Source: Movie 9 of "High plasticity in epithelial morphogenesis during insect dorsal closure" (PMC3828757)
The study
During dorsal closure the epidermal flanks of an insect embryo meet at the dorsal midline and replace the extraembryonic tissue that covered the yolk. Wild-type Tribolium has two such tissues, serosa and amnion. The authors compare wild type with embryos after parental RNAi against Tc-zen1, which removes serosal identity and leaves the amnion as the only extraembryonic tissue.

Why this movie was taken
It gives a side view of a living Tc-zen1 RNAi embryo, to follow whole-embryo shape. Transmitted white light, single focal plane, no fluorescent marker; the thin amnion can hardly be told from the yolk beneath it in this kind of image. One panel, anterior left, dorsal up; parts of neighbouring objects show at the edges. Recorded at 22°C; the printed clock runs from 0 to 1149 min. The stated frame intervals (1 min, later 2 min) do not fully match the frame count, so use the clock. Scale bar 100 µm.

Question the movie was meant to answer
Without a serosa, how do the dorsal surface, the yolk and the embryo's body change in shape and position during this period?

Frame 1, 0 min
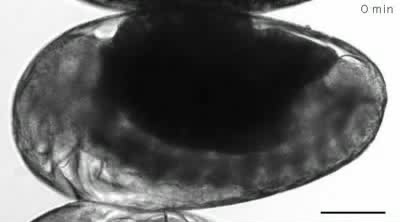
This embryo has finished retracting its germ band and now lies along the ventral side of the egg, cradling a yolk mass that its flanks have not yet enclosed. The head fills the anterior end, folded appendages lie beneath it, the segmented trunk curves under the yolk and the abdomen rises at the posterior. The yolk is dense enough to block the transmitted light, so it serves as a natural marker of the dorsal opening.

In wild-type Tribolium, the serosa and amnion rupture ventrally and are drawn back over the yolk. The contracting serosa folds into a dorsal organ that sinks into the yolk, while the flanks advance to the midline. Tc-zen1 RNAi removes the serosa, so here the amnion alone must cover the yolk and be cleared, and the movie tests how well it can shape the back without its partner.

At clock 0 the dorsal side is still open: yolk bulges up to the eggshell at mid-body, broad and blunt, with clear, probably fluid-filled gaps between embryo and shell before and behind it. The amnion presumably spans this surface, but it cannot be resolved here, nor can the epidermal margins, so any tension must be inferred from later changes in yolk shape.

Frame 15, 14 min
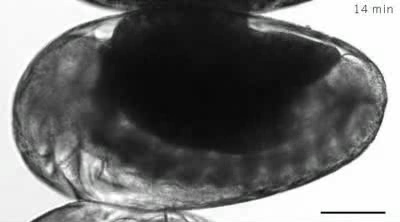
The embryo largely holds its open-backed shape for 13 minutes, then the yolk surface behind the bulge begins to sink. The yolk still bulges against the eggshell at mid-body, and the trunk and abdomen keep their places, so neither sustained contraction of the dorsal covering nor visible advance of the flanks is under way.

Two changes show along the posterior yolk. The bulge's rear edge creeps about 6 µm toward the head, and the thin fluid slit beneath the shell wavers in width without a trend. Then, between 13 and 14 min, the yolk surface just behind the bulge drops by roughly 8 µm and the clear gap there deepens. This could be the start of a contraction in the amnion or in the yolk's surface layer, or a local shift of yolk; neither layer is resolved. A drop of this size in about a minute is too fast for growth, so a contractile or hydraulic cause is more likely. One step cannot show whether it will last.

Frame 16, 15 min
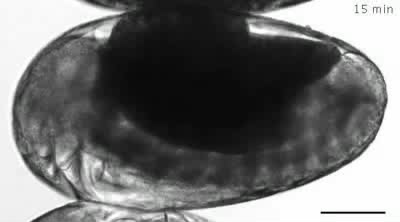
The posterior yolk keeps sinking abruptly, the first clear movement in this embryo. Just behind the mid-body bulge its dorsal surface drops by another few micrometres in one minute, so the fluid-filled gap beneath the shell deepens and the bulge's rear face looks steeper. Farther back, the yolk presses up against the shell and closes the narrow rear part of that gap. The posterior tip, head, appendages and trunk barely move, so this is yolk being displaced locally rather than the embryo shifting as a whole.

The amnion could be tightening behind the bulge and squeezing yolk toward the abdomen, but contraction of the yolk mass or a push from the flanks would look similar. Because the sinking began a minute earlier and continues in the same place and direction, it is a real movement, though two steps cannot tell a lasting change from a passing pulse. Local reshaping of the back can therefore be fast even at 22°C. No advance of the flanks is visible.

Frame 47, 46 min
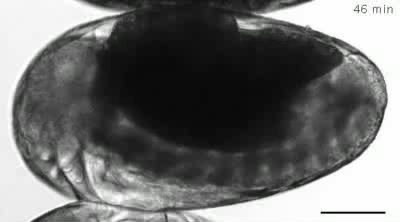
The yolk surface behind the mid-body bulge is pulsing rather than sinking steadily. The gap reaches its greatest depth at about 16–17 min, then largely fills by 20–25 min as the yolk rises toward the shell. Fluid then lies mainly in a slit farther back, most open around 26 and again at 42 min, before that slit closes and a smaller pocket reopens against the bulge at 46 min. So the dip at 15 min was one phase of a reversible movement, not a lasting change.

The bulge keeps part of the pulse: its rear edge sits roughly 15 µm farther toward the head, nearly all of it gained between 15 and 20 min, while the dip opened. The quick drop and slower refilling resemble an abrupt contraction followed by relaxation. Contractile yolk or amnion could drive this, with fluid shunted beneath the shell.

The embryo moves too, but differently. The head tips slowly, its upper part drifting several micrometres toward the anterior pole and ventrally while the mouthparts sink. This is steady rather than pulsed, so it does not explain the yolk's pulses. Flank advance remains undetectable.

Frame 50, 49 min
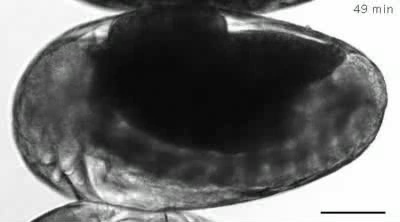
The yolk pulse now travels backward. The pocket of fluid against the bulge at 46 min deepens and lengthens minute by minute until, at 49 min, it forms one continuous channel beneath the shell reaching nearly to the yolk's posterior end. The posterior yolk surface thus peels away from the shell progressively, front to back, covering roughly 100 µm in three minutes.

Meanwhile the bulge's rear face moves about 20 µm forward, fastest in the last minute, while its front edge advances only slightly, so its contact with the shell narrows. The yolk's posterior tip becomes blunter. Displaced yolk has probably gone partly forward and partly toward that tip.

A contraction spreading backward through the amnion or the yolk's surface layer would explain this order, but neither is resolved. Fluid pushed in from elsewhere is an alternative. Head, appendages and trunk stay put, which argues against whole-embryo movement. Given the earlier reversals, this may be another pulse, and flank advance remains undetectable.

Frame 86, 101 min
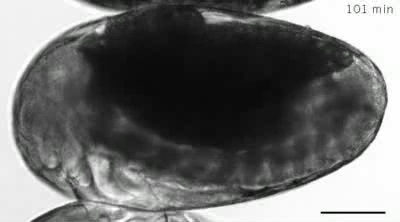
The yolk's pulses now leave a net change, with the bulge edging toward the head at each one. The posterior fluid channel closes by 55 min, and two further pulses follow. At 75–77 min the pocket behind the bulge deepens and opens backward, then closes by 81 min. At 97 min the pocket deepens again against the bulge, and by 99 min the opening has reached the posterior yolk before closing at 101 min. The bulge's rear face holds between pulses and steps forward with each, by about 20 µm at 73–77 min and another 20 µm at 89–95 min, without springing back fully. The interval between pulses has shortened from about 30 to 20 min.

This resembles a ratchet driven by repeated contraction of the amnion or yolk surface, though neither is resolved. Contraction waves that start anterodorsally and run backward, with abrupt contraction and slower relaxation, are known in wild-type Tribolium extraembryonic membranes (PMC12538966).

Yolk also moves forward at the bulge's front, where its step softens and the fluid pocket behind the head shrinks. Beneath it the head keeps tipping ventrally, by roughly 10° since the start, and the mouthparts descend with it. Flank advance remains undetectable.

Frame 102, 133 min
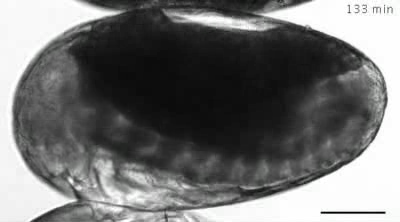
The yolk's pulses now come much faster, and between them they carry the dorsal bulge steadily toward the head. The surface behind the bulge sinks sharply by 107 min while the rear face has hardly moved, then dips again at about 113, 121, 127 and 133 min, so the interval has shortened to 6–8 min. The rear face moves roughly 20 µm headward between 107 and 111 min and about 50 µm over the whole interval, without springing back. Fluid fills the vacated space, and the pocket under the shell no longer closes fully between dips.

Yolk also advances toward the head, nearly eliminating the front fluid pocket, while its posterior tip extends slightly toward the abdomen. Repeated contraction of the amnion or yolk's surface layer would probably explain both the pulses and the forward retreat; neither layer is resolved.

The head tips further ventrally, by about another 5°, its pale upper part sliding forward and down as yolk moves in above it. The appendages beneath rearrange with it. At the other end a clear rim widens between abdomen and posterior pole. The embryo is therefore changing posture while the bulge retreats. Flank advance remains undetectable.

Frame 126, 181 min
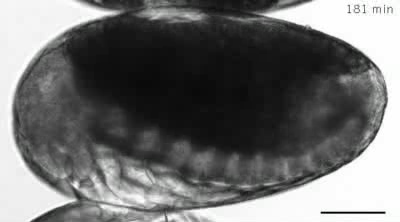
The yolk's back levels out while it is still pulsing. The bulge's rear face keeps moving headward, roughly 40 µm over the interval, and shrinks until the step disappears around 169–175 min, leaving one smooth arc. The yolk behind it rises between pulses, so the deep fluid pocket is shallow at 139–141 min, but it dips and refills again at about 143, 149, 155, 167 and 175 min. By 181 min a small pocket remains nearer the head.

The forward shift has therefore lasted, whereas each sunken phase is brief. Pulsed tension in the amnion or yolk surface may be spreading out along the back as the bulge is absorbed, though passive yolk spreading remains possible.

The embryo is flexing at the same time. The head tips ventrally by about another 5°, while the front trunk behind it rises by roughly 7 µm toward the yolk, so the body bends ventrally where head and trunk meet. Trunk segments stand out as a clearer row of blocks and the appendages have rearranged; thickening flanks or a slight roll could contribute. A paler, mottled rim now edges the dorsal yolk, but no flank margin is visible, so closure remains unproven.

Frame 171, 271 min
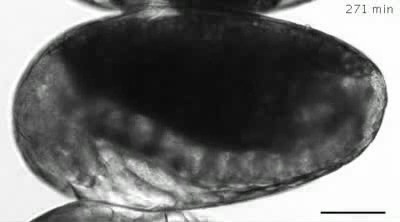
The embryo's body is now doing more of the moving than the yolk, and it is flexing ventrally. The front trunk segments rise about 15 µm toward the yolk and shift 5–12 µm toward the head, whereas mid-trunk segments slide about 13 µm headward with almost no rise and the rearmost move least. The front of the trunk therefore slopes more steeply. Meanwhile the head keeps tipping the other way, its upper part moving forward and ventrally, so the body folds at the junction between head and thorax. The space beneath the thorax widens, and the legs settle into straighter, more parallel strips. A slow roll could alter some outlines, but opposite movement of head and thorax fits bending better.

The yolk's pulses die down rather than stopping at once. The surface dips clearly at 187 min and refills by 191 min, then only shallow slits open at about 203, 219, 231 and 247 min. The levelled back holds and the fluid pocket nearer the head shrinks. Whatever contracts is probably losing slack or activity.

The mottled rim becomes more distinct, and rounded droplets or cells gather at the yolk's posterior tip. The rim could be thin yolk, amnion or advancing flank, so closure remains unproven.

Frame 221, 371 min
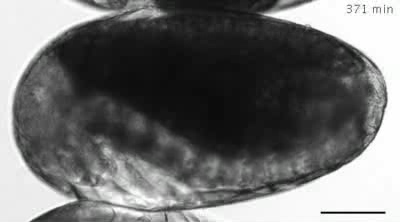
The embryo keeps flexing, more slowly, while the yolk is almost quiet; only a thin slit opens beneath the posterior shell at about 301 min and closes again. Mid-trunk segments shift another 10–15 µm toward the head, the front ones move 2–9 µm headward and 5–8 µm dorsally, and the rearmost segments only about 3 µm. The front of the segment row is therefore compressed by about 8 µm, but the row behind is stretched by about as much, so the trunk as a whole does not shorten. Mid-body tissue is probably being drawn forward into the bend. The head tips a few more degrees ventrally. Below, pale leg strips rearrange and reach farther back, by growth, bending or different legs entering focus.

The mottled dorsal rim becomes more extensive, and the posterior yolk turns greyer and grainier as the abdominal body wall's outline blurs into it. Body wall rising over the yolk's sides would probably look like this, but thinning yolk or a roll would too. From about 337 min the clear space at the posterior pole opens farther dorsally, and the abdominal end becomes rounder. No flank margin can be followed, so closure remains unproven.

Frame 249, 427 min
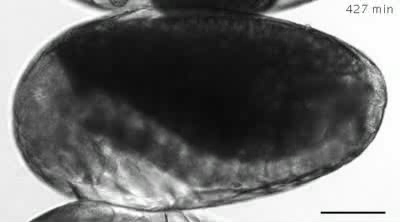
The embryo continues the slow headward creep of its mid-trunk, while the yolk's overall shape stays almost fixed and no pulse is visible. Mid-trunk segments shift by about 6–7 µm toward the head and the segments just behind the head by about 3 µm, so the front of the row compresses a little more. The row behind lengthens by nearly the same amount, leaving the trunk's total length unchanged. This favours redistribution of tissue along a bending body over shortening of the trunk. The head's ventral tilt and the slope of the front trunk change very little, so the flexure is nearing a plateau.

The trunk wall also forms a more even band beneath the yolk. Its individual blocks become less distinct, and the yolk's lower border is flatter and sharper where it meets them. The body wall may be thickening, or a different level may be in focus. Around the abdomen, this pale band is easier to follow up toward the posterior pole, against greyer yolk, while droplets or cells remain clustered at the yolk's upper rear corner.

The posterior clear space does not widen further, so the abdomen's withdrawal from the shell has paused. With no traceable flank margin, closure remains unproven.

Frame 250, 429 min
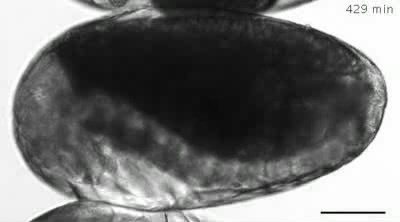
The embryo holds its shape over these two minutes. The front face of the yolk, the head tissue beside it, the trunk segments and the legs all keep their positions, and the posterior clear space stays the same width. The slight softening of texture in the head and along the yolk's front edge has no direction and moves no boundary, so it is more likely an imaging change than tissue remodelling.

This stillness fits the slow creep of the mid-trunk, which at about 7 µm per hour would carry it well under a micrometre in this time, too little to see. It is more telling about the yolk: early on, its surface could shift by many micrometres within a minute or two, and no such pulse occurs here. Whatever tension the amnion or yolk surface carries is probably balanced for now, though neither layer is resolved. Closure remains unproven.

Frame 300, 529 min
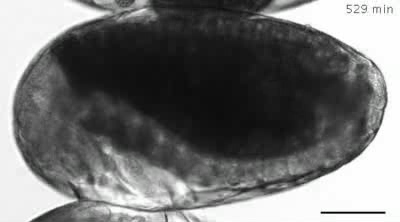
The rear of the yolk's back is now drawing forward, away from the abdominal tip. Until about 445 min, rounded droplets or cells fill the upper rear corner against the shell. From about 463 min clear space enters there, and by 479–495 min a pale cleft separates the rounded end of the mottled dorsal layer from the abdomen behind it. By 529 min the clear space has advanced roughly 20 µm along the shell without springing back, unlike the early pulses. So the posterior space, whose opening I said had paused, is enlarging again, now mainly dorsally.

The yolk's front upper corner meanwhile creeps several micrometres headward, so the dorsal contents may be shifting forward as a unit. Tension in the amnion or an advancing abdominal wall closing from behind could drive this; abdominal bending could also open the cleft.

Greyer tissue encroaches further on the posterior yolk, consistent with rising flanks or a slight roll. The legs rearrange slowly and spread backward, while the trunk barely moves. No flank margin is resolved, so closure remains unproven.

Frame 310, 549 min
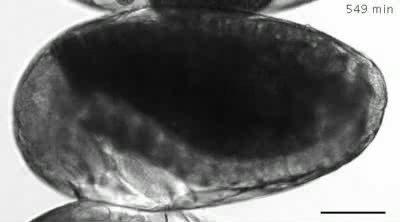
The embryo is now mostly holding its posterior cleft rather than extending it. The gap between the rounded end of the mottled dorsal layer and the abdomen stays open throughout these 20 minutes and becomes slightly clearer. The layer's end retreats headward by a few micrometres at most, close to what can be resolved, and the clear space along the shell barely advances. Because the gap neither closes nor springs back, the separation looks like a lasting change, unlike the early yolk pulses. Slow tension in the amnion or an abdominal wall folding in from behind could hold it open, but the frames cannot separate the two.

Droplets or cells within the dorsal layer shift slightly against one another, so its contents are still rearranging. The legs also change a little, with one pale strip becoming broader and better outlined, by movement or a change in focus. The yolk's front face and the trunk segments hold their positions. No flank margin is visible, so closure remains unproven.

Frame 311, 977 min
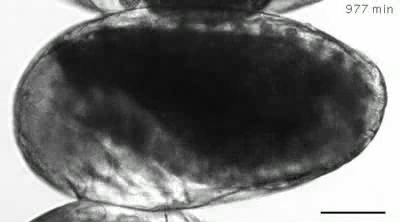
The embryo now appears to have a tissue layer over its back, the strongest sign yet that closure is well advanced. The mottled dorsal rim has become a paler band of alternating light and dark blocks, running from near the head to the posterior pole. Beneath it, the yolk's upper border is straighter, sharper and roughly 15–20 µm farther from the shell. The repeating blocks could be segmental body wall that has risen from the flanks and displaced the amnion, but no midline or seam is resolved, and thinning yolk or a roll could contribute.

My 549 min reading of the posterior cleft as lasting was premature: it is no longer a distinct gap, and the pale band now runs through its position.

Ventrally, yolk reaches lower into the abdomen and the pale wall beneath it looks thinner, so yolk has probably redistributed within the body. The legs form narrower, slanting strips, through growth, movement or changed focus. With over seven hours between views, the order and pace of these changes are unknown.

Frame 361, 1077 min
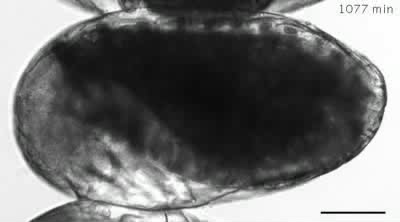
The embryo's body wall is probably differentiating in place, while its overall shape holds. Along the thoracic flank above the legs, one faint curved line is visible early and sharpens within about 20 min; a second becomes distinct from about 1043 min and a third is emerging by 1077 min, a few tens of micrometres apart, with the first barely moving. These are probably segmental furrows or folds deepening as the wall matures, though tracheae or muscle, or a slight change in focus, could look similar. The legs hold their slanting arrangement, and their outlines become crisper.

The embryo also starts to move in small, sudden steps: around 1019–1021 min the thorax and legs shift by a micrometre or two within one or two frames while the neighbouring eggs and most of the shell stay still. Early muscle activity would probably explain this.

The pale dorsal band persists, and fine folded or looped outlines appear within its posterior part, which fits a tissue layer better than simply thin yolk. The yolk's straight upper border neither sinks nor rebounds, so the back has settled into a stable form with no sign of reopening or pulsing. This strengthens the reading that closure is well advanced, but the midline remains out of view, so completion and the amnion's fate cannot be judged.

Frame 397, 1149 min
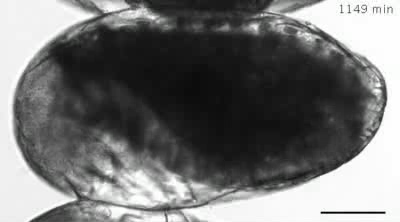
The embryo keeps its overall form but now twitches. At 1085 min the thorax dips ventrally by roughly 2–3 µm, the legs shift, and the abdominal end jerks; by 1087 min most of this has reversed, while neighbouring eggs stay still. A movement that comes and goes within a few minutes across the whole body is probably muscular, and suggests that the body wall's muscles are becoming active. With frames two minutes apart, shorter twitches could be missed.

The curved lines along the thoracic flank persist in place to the end, at the same spacing and with the first two about as distinct as before, so they are lasting structures such as segmental furrows, tracheae or muscle borders rather than something passing through focus. At the front of the back, small looped outlines in the dorsal layer resolve into compact spots by about 1113 min, and a fine crease beneath the shell becomes clearer, as slow folding of the body wall might produce.

The pale dorsal band and the yolk's straight upper border hold, even through the twitch. Without a serosa, this embryo has thus replaced its bulging yolk back with a stable, level one, probably under a closing body wall, but this side view cannot show whether the flanks fused or what became of the amnion.

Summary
At clock 0, this Tc-zen1 RNAi embryo lies beneath yolk that bulges to the eggshell through an open back. With no serosa, the amnion alone should cover that yolk until the flanks close. The yolk surface behind the bulge pulses, sinking within minutes and refilling, with deep dips at about 17, 48, 77 and 97 min and then every 6–12 min to 187 min. At 46–49 and 97–99 min the opening runs from front to back. The bulge's rear face steps headward with the early pulses and keeps the gain, about 120 µm between 15 and 133 min, and the step is gone by about 175 min. Pulses then weaken, the last slit opening at about 301 min. Meanwhile the body flexes: the head tips ventrally from the first hour, by very roughly 35° at 549 min, while the front trunk rises toward the yolk and the mid-trunk slides headward. A cleft separates the dorsal layer from the abdomen by 479–529 min but is gone by 977 min. By then a pale band covers the yolk's straight upper border, and yolk reaches lower in the abdomen. This form lasts to 1149 min, through a brief whole-body twitch at 1085 min. Contractile amnion followed by rising flanks would probably explain the sequence, but neither tissue is resolved.

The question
The movie answers partly. It clearly shows the yolk changing from a blunt mid-body bulge (0 and 49 min) to a level mass lying farther toward the head (271 min), then one beneath a pale dorsal band (1149 min). It also shows that the bulge's retreat coincides with ventral flexure of the head against the thorax, mostly before 271 min. I saw no deep dorsal pit like the wild-type dorsal organ, though one focal plane could miss it; an amniotic dorsal organ is reported to form even without a serosa (PMC4786423). The frames do not show flank margins, midline fusion or the amnion's fate, and they skip 549–977 min. In the study's dorsal movie of another Tc-zen1 RNAi embryo the flanks do cover most of the back, so closure here is probable, not demonstrated.

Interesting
First, the yolk's pulses speed up from about 30 min apart to 6–12 min as the bulge retreats, suggesting ratcheted contraction. Backward-running contraction waves occur in wild-type Tribolium membranes (PMC12538966), so amnion alone may keep this activity. I am confident of the movement but unsure of its source. Live myosin and membrane reporters could show whether amnion or yolk surface contracts; laser cuts or myosin inhibition would test the need for tension.

Second, the head tips ventrally while the thorax rises. The front of the segment row compresses and the rear stretches between 181 and 549 min, but total trunk length stays nearly constant, so this is bending rather than shortening. I am confident of the opposite movements, less of the exact angle. Whether flexure pulls the amnion forward or the retreating bulge makes room for flexure could be tested by cutting the amnion and tracking the head.

Third, the late pale dorsal band shows alternating light and dark blocks while yolk reaches lower ventrally. Segmental body wall or muscle may be displacing yolk from the back, and the late twitch fits working muscle. I am confident of the band but not of its identity. Epidermal, amnion and muscle markers imaged dorsally between 549 and 977 min would identify it and show whether the flanks fuse.

